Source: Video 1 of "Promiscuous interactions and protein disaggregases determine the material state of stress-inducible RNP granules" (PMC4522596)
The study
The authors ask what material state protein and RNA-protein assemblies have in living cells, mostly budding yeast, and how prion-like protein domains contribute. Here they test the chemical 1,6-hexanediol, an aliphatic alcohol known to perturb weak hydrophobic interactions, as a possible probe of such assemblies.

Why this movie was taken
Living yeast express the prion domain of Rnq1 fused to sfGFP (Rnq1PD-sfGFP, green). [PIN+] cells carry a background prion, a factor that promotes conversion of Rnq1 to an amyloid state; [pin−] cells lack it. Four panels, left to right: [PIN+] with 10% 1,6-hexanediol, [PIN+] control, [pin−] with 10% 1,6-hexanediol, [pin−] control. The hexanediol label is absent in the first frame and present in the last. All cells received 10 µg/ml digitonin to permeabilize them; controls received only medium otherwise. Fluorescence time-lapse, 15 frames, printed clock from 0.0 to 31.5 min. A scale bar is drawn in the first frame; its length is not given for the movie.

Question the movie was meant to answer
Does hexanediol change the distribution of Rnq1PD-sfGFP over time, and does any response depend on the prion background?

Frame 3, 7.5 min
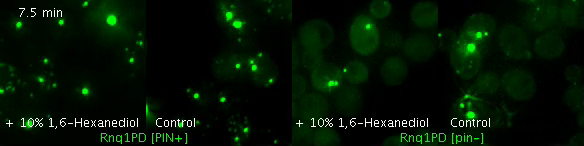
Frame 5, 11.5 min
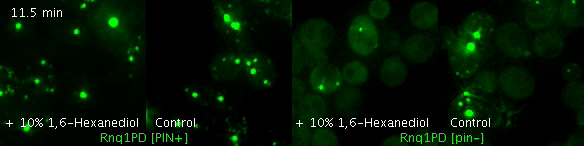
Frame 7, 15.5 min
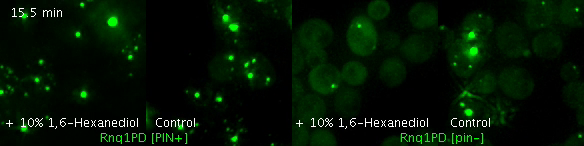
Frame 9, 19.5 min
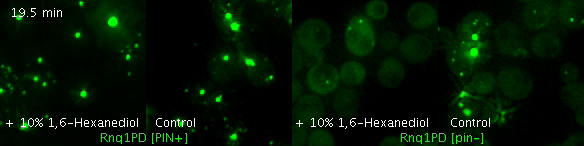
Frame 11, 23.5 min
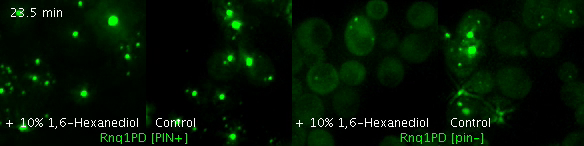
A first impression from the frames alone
A star-shaped fibre array with radiating arms becomes visible in untreated [pin−] cells. Seen: this area holds only faint wisps at first. By 13.5 to 15.5 min branches are visible, and at 19.5 to 23.5 min several arms meet at a bright hub; the array later looks somewhat dimmer. The notes record strand brightening but not this aster-like form. Inference: arms meeting at a hub suggest fibre growth or bundling from a nucleation centre without the [PIN+] template. Established: ring- and ribbon-shaped aggregates are known during induction of other yeast prions, so conversion on the way to a prion is one possibility. Drift of the focal plane through a fibre network that was already there is a strong alternative.

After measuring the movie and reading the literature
Star of prion-protein fibres was already there
In one spot of one movie of yeast without the template prion, a fluorescent prion fragment forms a branched fibre tangle whose core is already visible in the first frame, then fades, brightens and partly fades again, so its birth from a centre is not shown and its cause is untested.

The prion domain of Rnq1 appears in this paper as round foci: amyloid in [PIN+] cells, hexanediol-sensitive in [pin−] cells. The reader saw a star of fibres become visible in the untreated [pin−] panel and inferred growth or bundling from a nucleation centre. The tests that would settle this, z-stacks, an amyloid dye, a second marker and the prion status of the cell, cannot be run on a finished movie.

The structure is real, once: one hub with at least three arms, in one panel of one movie. Its birth is not shown. Frame 1 already holds the hub bar, upper knob and right arm. The hub reads 38 in frame 1, about 20 in frames 2-4, 71 in frame 11 and 38-43 in frames 13-15. The layout of frame 10 is found in frame 1 (r=0.70, maximum elsewhere 0.43), though barely above background in frames 2 and 4. Compression smooths frames 1-3. The reader probably took a dim interval for an empty start.

Why it swings is unresolved. The arms show no net gain over the local haze by the end, which favours a network that moved in and out of the sampled stack. Against that, the raw box mean (18 to 33) and ridge count (49 to 149) end above frame 1, and the images are maximum projections of 8-14 sections. A flat neighbouring cell rules out gain change and bleaching. I put visibility change of an existing network at about 60% and real growth or bundling on it at about 30%.

One side result: the large focus in the adjoining strand-bearing cell shrinks from 61-67 to 11 pixels. Condensate feeding fibres is possible, but that cell's strands do not brighten, and a focus leaving the stack would look the same. It is one focus in one cell.

The other movie with this reporter shows only puncta by eye. A line detector was too unspecific to count. The paper's Figure 1 and text passages show or describe only foci.

Rnq1 fibres are known. GFP-Rnq1 makes a dot, a ring and then a fibre network in [RNQ+] cells, and a C-terminal piece makes a peripheral network often at the bud neck. A dot with lines in all directions was reported for Rnq1-YFP in [PIN+] cells with excess Sup35 prion domain, but not in [pin−] controls. What remains new is one such network in a nominally [pin−] culture.

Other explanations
1. Real growth or bundling on the pre-existing network (about 30%). For: hub up about 3.5-fold from frames 2-4 to 11 and about 1.9-fold over frame 1; raw box mean and ridge count higher at the end. Against: hub back near frame 1 by frames 13-15, no arm gain over local haze, no arm tip seen advancing. Untested: total fibre signal through the volume.
2. De novo nucleation of the star during the movie, the reader's inference (about 3%). Against: hub and arms in frame 1.
3. Codec artefact alone (about 5%). Explains smoothing in frames 1-3, not the persistent layout or the peak at 9-11.
4. Bleaching or display scaling (about 2%). Against: neighbouring haze is flat.
Separate question of identity: amyloid fibres, decoration of septins or other cytoskeleton, wall creases, or a dying permeabilized cell. None can be tested here, and I give no ranking beyond noting published Rnq1 fibre networks.

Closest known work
Nearest: PMC10970677 (text opened; its figure images not seen). GFP-Rnq1 makes a dot, then a thin ring from the dot, then a network of thin fibres; the last 72 residues with GFP make a fibrous network at the cell periphery, often at the bud neck, read as de novo amyloid. Same: dot plus fibre network of Rnq1 material. Differs: those were [RNQ+] cells at 3 and 24 h; C-terminally tagged Rnq1-GFP did not form elongated structures. It also reports hexanediol-sensitive GFP-Rnq1 droplets in Δrnq1 [PSI+] cells.
PMC4287349 (opened): one Rnq1-YFP dot with lines extending in all directions, in 7% of [PIN+] cells overexpressing Sup35NM. Same: star-like form. Differs: [pin−] controls formed no aggregates, which goes against the form arising without [PIN+].
PMC2809767 (opened): Rnq1 fragments form fibre networks with lateral association in vitro.
PMC2835767 (opened): the passage returned had no relevant morphology.
Left as new: one fibre network in a nominally [pin−] culture with a C-terminal tag.

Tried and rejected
Bleaching or gain change: hazy cell flat. General defocus: neighbour edge sharpness flat, but this cannot exclude a thin structure leaving the stack. Automated line detector: unspecific. At the stricter threshold the [pin−] control gives 219-583 line pixels per frame, but the [PIN+] control gives 0-321 and Video 2 gives 22-334, by eye from clustered foci and bright cells, so the ranges overlap. Rescaling Video 2 to one quarter gives 0, but that scaling was arbitrary and is not counted as evidence. A fixed-box count of the large focus was spoiled by drift and text and replaced by tracked components; the text mask can only hide part of the focus early, so it would understate the decline.

